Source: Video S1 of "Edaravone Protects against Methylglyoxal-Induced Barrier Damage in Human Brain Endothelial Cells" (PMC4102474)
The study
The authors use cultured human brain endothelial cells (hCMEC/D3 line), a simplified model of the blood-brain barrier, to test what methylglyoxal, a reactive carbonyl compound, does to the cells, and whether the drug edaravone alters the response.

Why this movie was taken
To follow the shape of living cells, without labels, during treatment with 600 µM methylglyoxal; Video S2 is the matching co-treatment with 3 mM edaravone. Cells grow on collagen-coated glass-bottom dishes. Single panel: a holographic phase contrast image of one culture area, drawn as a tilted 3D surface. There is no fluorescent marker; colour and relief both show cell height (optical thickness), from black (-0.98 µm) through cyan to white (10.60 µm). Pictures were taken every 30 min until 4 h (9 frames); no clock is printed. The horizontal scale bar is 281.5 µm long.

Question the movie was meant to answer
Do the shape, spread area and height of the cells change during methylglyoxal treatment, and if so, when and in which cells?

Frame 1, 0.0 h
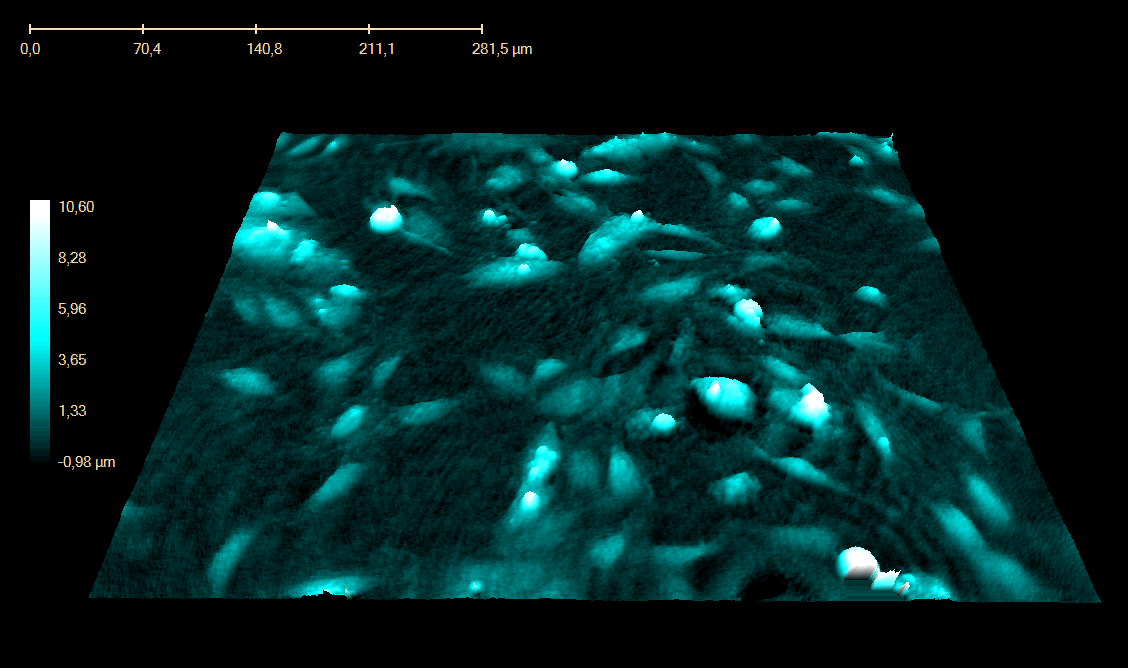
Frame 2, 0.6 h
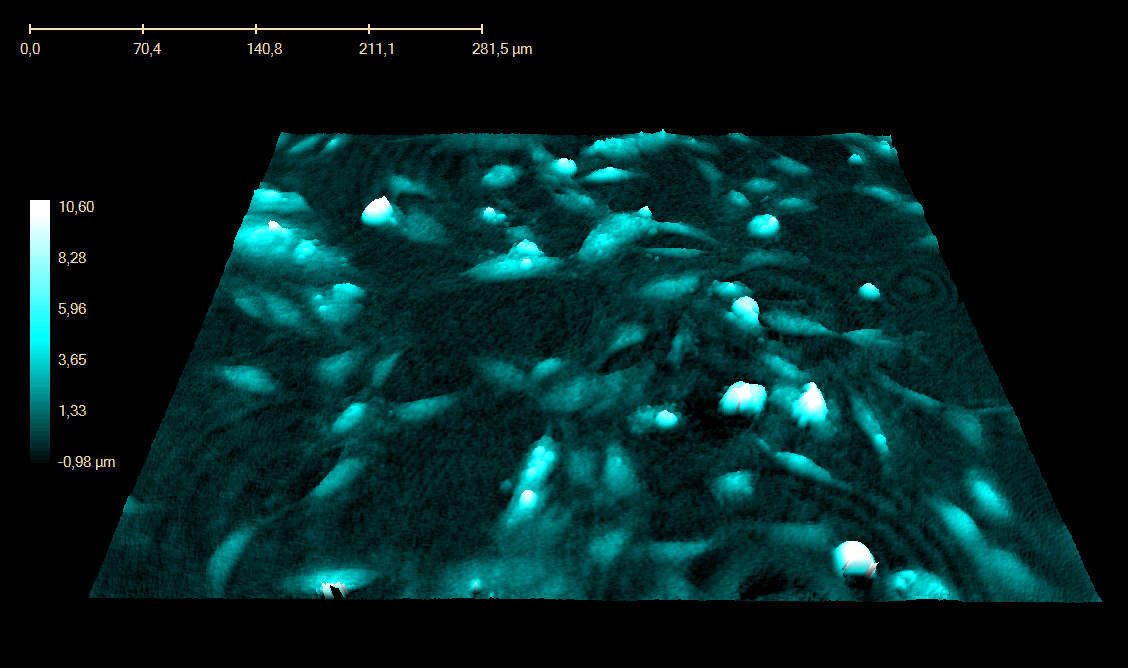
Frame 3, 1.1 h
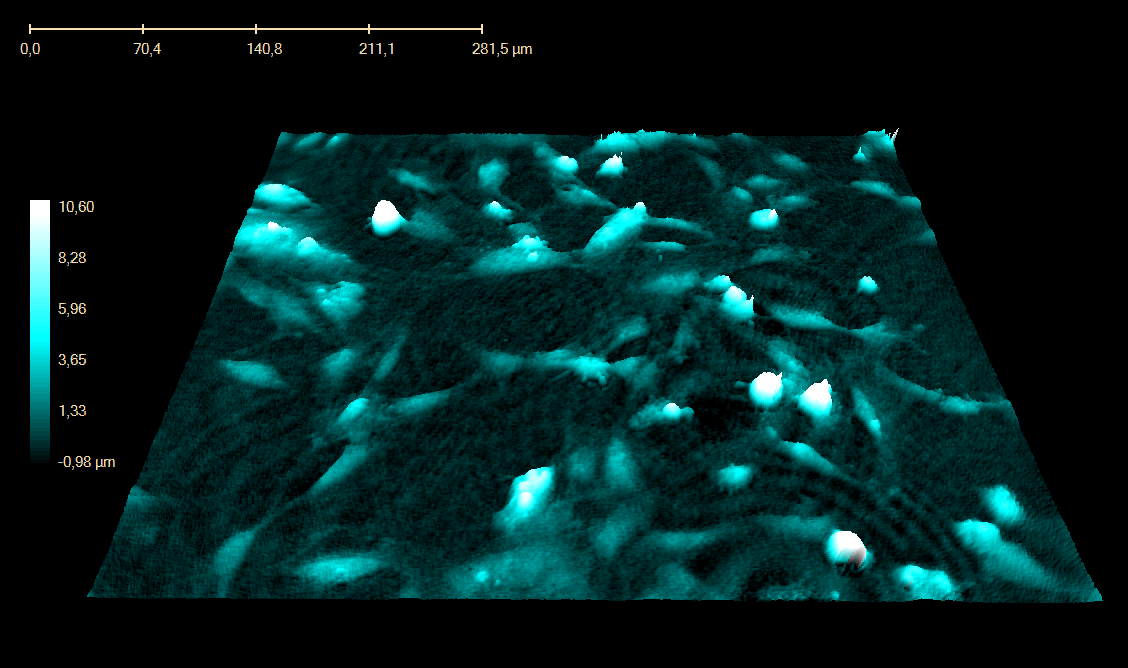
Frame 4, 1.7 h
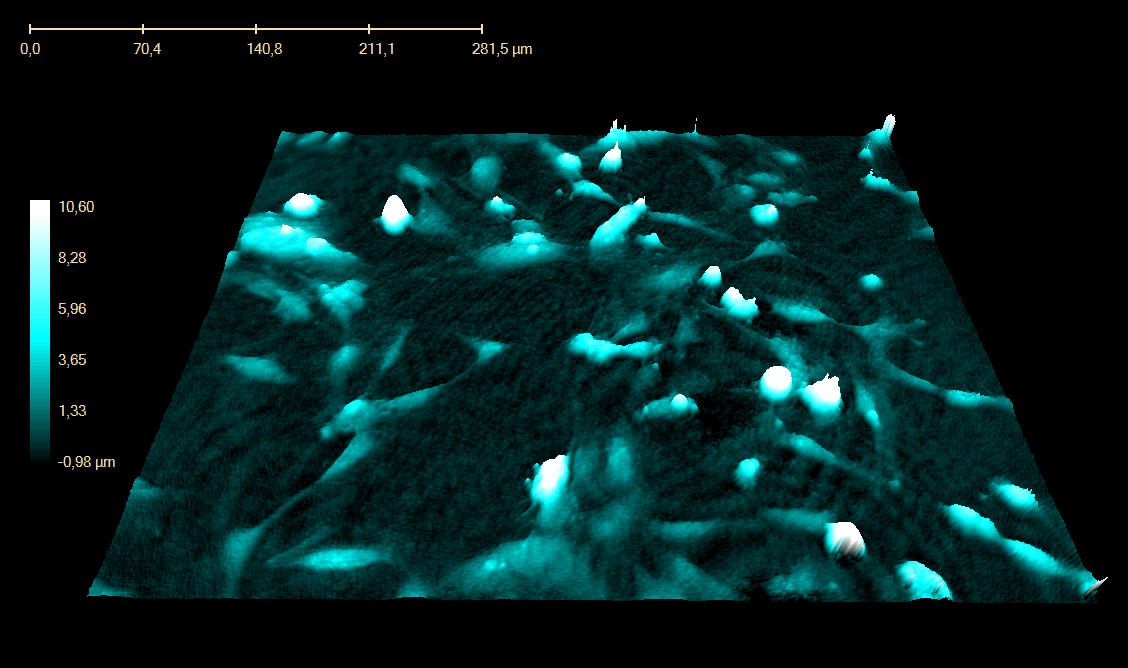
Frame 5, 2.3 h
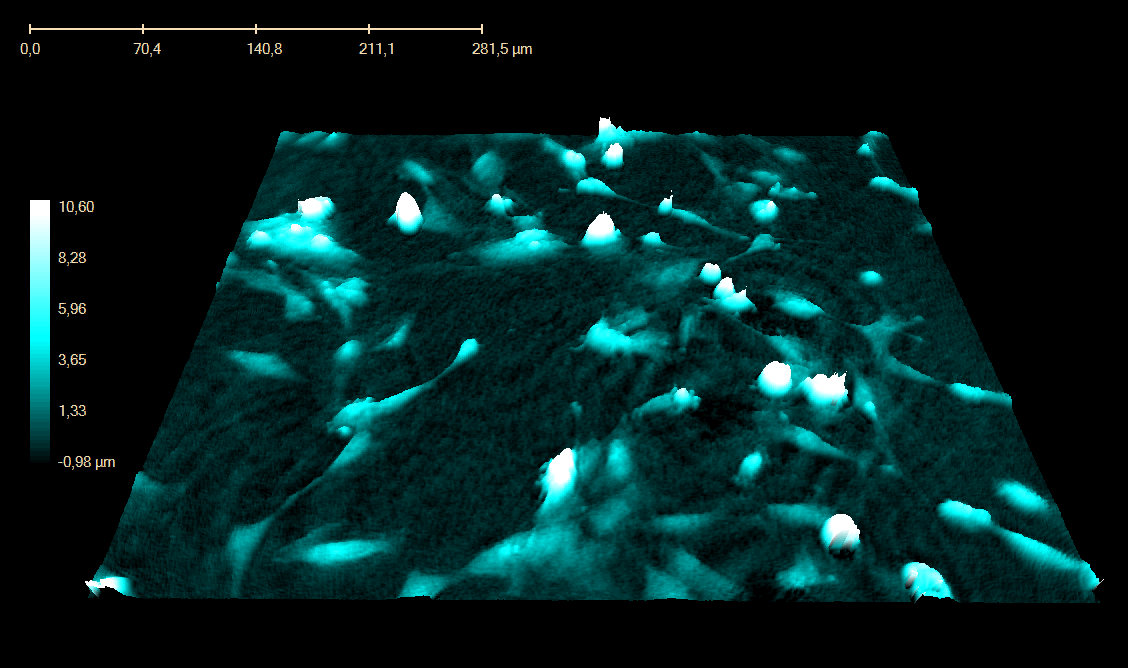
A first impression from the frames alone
The contracting cell is displaced toward one tall neighbour as it rounds, then stops. Seen: while the broad cell narrows into a dome (frames 1-3), the gap between its peak and that of the tall neighbour shrinks by roughly 40% by eye. The gap then stays nearly constant to frame 8. The small oval cell below hardly moves sideways over frames 1-3, so field drift does not easily explain the shift. The ground vacated is on the opposite side, next to the small pointed cell. Inference: the cell let go on one side and was reeled in by attachments kept on the other, perhaps a surviving cell-cell junction. The notes describe rounding but not this directed approach. If general, surviving contacts would decide where gaps open in a barrier layer.

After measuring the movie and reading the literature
Rounding cell shifts sideways, but neighbours do not steer
One brain-vessel cell treated with methylglyoxal really slides about half the distance toward a tall neighbour while it rounds up, but this is one cell: across 19 rounding events in the same movie 7 moved toward the nearest cell and 7 away, and no link between the two cells can be seen beforehand.

First, what cannot be tested: the movie has no junction, actin or adhesion label, so no cause of movement is shown. The direction rule, which can be tested, came out negative.

Methylglyoxal makes brain endothelial cells contract, and the question was whether one contracting cell is drawn toward a particular neighbour. I flattened the tilted display to a ground plane; drift is mainly along depth, about 5 px sideways over frames 1-4. In this one cell the peak still moves from x = 664 to 722 while the tall neighbour moves from 761 to 772, a 44% fall in separation by frame 3. Against six nearby cells the net shift is roughly 25-30 µm. It ends at frame 4, but the gap then widens from 50 to 69 px rather than staying constant, and the body hardly narrows at mid height; it translates and gains height.

The black ground on the vacated side is probably optical: each movie has one such patch, at nearly the same position. The match is not exact (27 px apart in y), and a camera-fixed test did not discriminate.

Release on the left is plausible, since thin threads trail there in frames 3-4. A link on the right is not seen: height between the bodies dips to or near open-substrate level in frames 1-2, and low material joins them only later. A hidden thin sheet is possible.

Among 19 separate rounding events in this movie, 7 moved toward the nearest neighbour and 7 away (mean cosine -0.02); for tall neighbours, 4 toward and 6 away of 15. Other thresholds agree. The test would usually catch a rule obeyed by half the cells but not one obeyed by 30%. From this cell a random direction points at some neighbour 63% of the time. Rounding cells do shift sideways more than stable ones (median 8 against 4 px per h, p = 0.002), yet only 2 of 19 shift 30 px or more, so this cell is an extreme case rather than a typical one.

The paper's Figure 6 circles this cell at 0, 1 and 4 h and shows the approach without comment. Rounding with fibres left after partial adhesion loss is known (PMC10165398). What is left as new is one measured shift and a negative count. Ordinary one-sided detachment is the most likely reading, with crawling the main rival; neither is proven. Labelled junctions and actin with faster sampling would settle the single case.

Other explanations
1. Pulled by a surviving cell-cell junction (about 12%). For: direction fits; low material joins the bodies by frames 3-4. Against: the height profile between them falls to 23 grey levels in frame 1 (open substrate 33) and 42 in frame 2, so no link is visible before contact; 7 toward and 7 away of 19 events. A sheet hidden by the halo remains possible; cadherin label or blocking antibody would be needed and does not exist here.
2. Ordinary crawling, or a shift set by the nucleus and substrate anchors (about 22%). For: steps of similar size occur at the 99th percentile in both movies (28.8 and 27.1 px per 30 min; some may be tracking swaps), and 3 of 82 stable tracks move as far. Against: coincides with height gain, then stops. Nucleus and anchors are not visible, so untested.
3. Drift or relief projection (under 2%). x drift is about 5 px; relief shifts tall objects in y, not x (geometry, inference).
4. Dark optical patch distorting the frame-1 outline (contributes; under 4% as the whole cause). Against: the cell keeps moving over frames 2-4 after largely clearing it.

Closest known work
PMC4102474 (opened, the source) is nearest: same cell, rounding and detachment reported, approach visible in Figure 6. Left as new: only the measured shift of one cell and the negative direction count (7 toward, 7 away of 19).
PMC10165398 (opened in part): HeLa interphase cells round by actomyosin contraction after partial loss of substrate adhesion and leave retraction fibres. Same: rounding with fibres left. Differs: enzyme trigger, no neighbour analysis in the passages read.
PMC4910015 (opened in part): edge retraction during mitotic rounding correlates with the spindle axis. Same: directional retraction while rounding. Differs: mitosis.
PMC7463699 (opened in part): introduction summarises rear-adhesion release and forward body translocation. Differs: spreading fibroblasts.
PMC5643129 (opened in part): endothelial cells in 250 µM methylglyoxal, lamellipodial speed nearly halved; no directed approach in the passages read.
PMC2845098, PMC4947187 (abstracts only): tensile endothelial junctions; mechanism lead only.

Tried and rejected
- Drift as cause: rejected, about 5 px in x against 64 px.
- Blackness of the left-hand ground as evidence of release: rejected, matching patch in both movies; but the camera-fixed against cell-fixed test was inconclusive because the patch is large relative to the drift, and the two patches are offset by 27 px in y.
- Mid-height narrowing: not found. Constant gap after frame 4: not found.
- Rule 'toward the nearest or nearest tall neighbour': not found at any of six threshold pairs (n = 8-24, mean cosine -0.18 to +0.09). All moving tracks together, rounding or not, show a slight bias toward neighbours in both movies (0.10 ± 0.04 and 0.12 ± 0.03; overlapping windows, and it vanishes in x alone, 48% and 47%), which may be tracking swaps.
- 'Large sideways shift is typical of rounding': rejected, 2 of 19.
- Direction test in Video S2: 3 events, uninformative.
- Segmentation after frame 6 failed because the bodies merge; peak tracks used. First registration script failed on an argument.
Not runnable: raw phase maps, labels, cadherin blocking. Limits: one field per condition, 30-min sampling, rendered and saturated height.

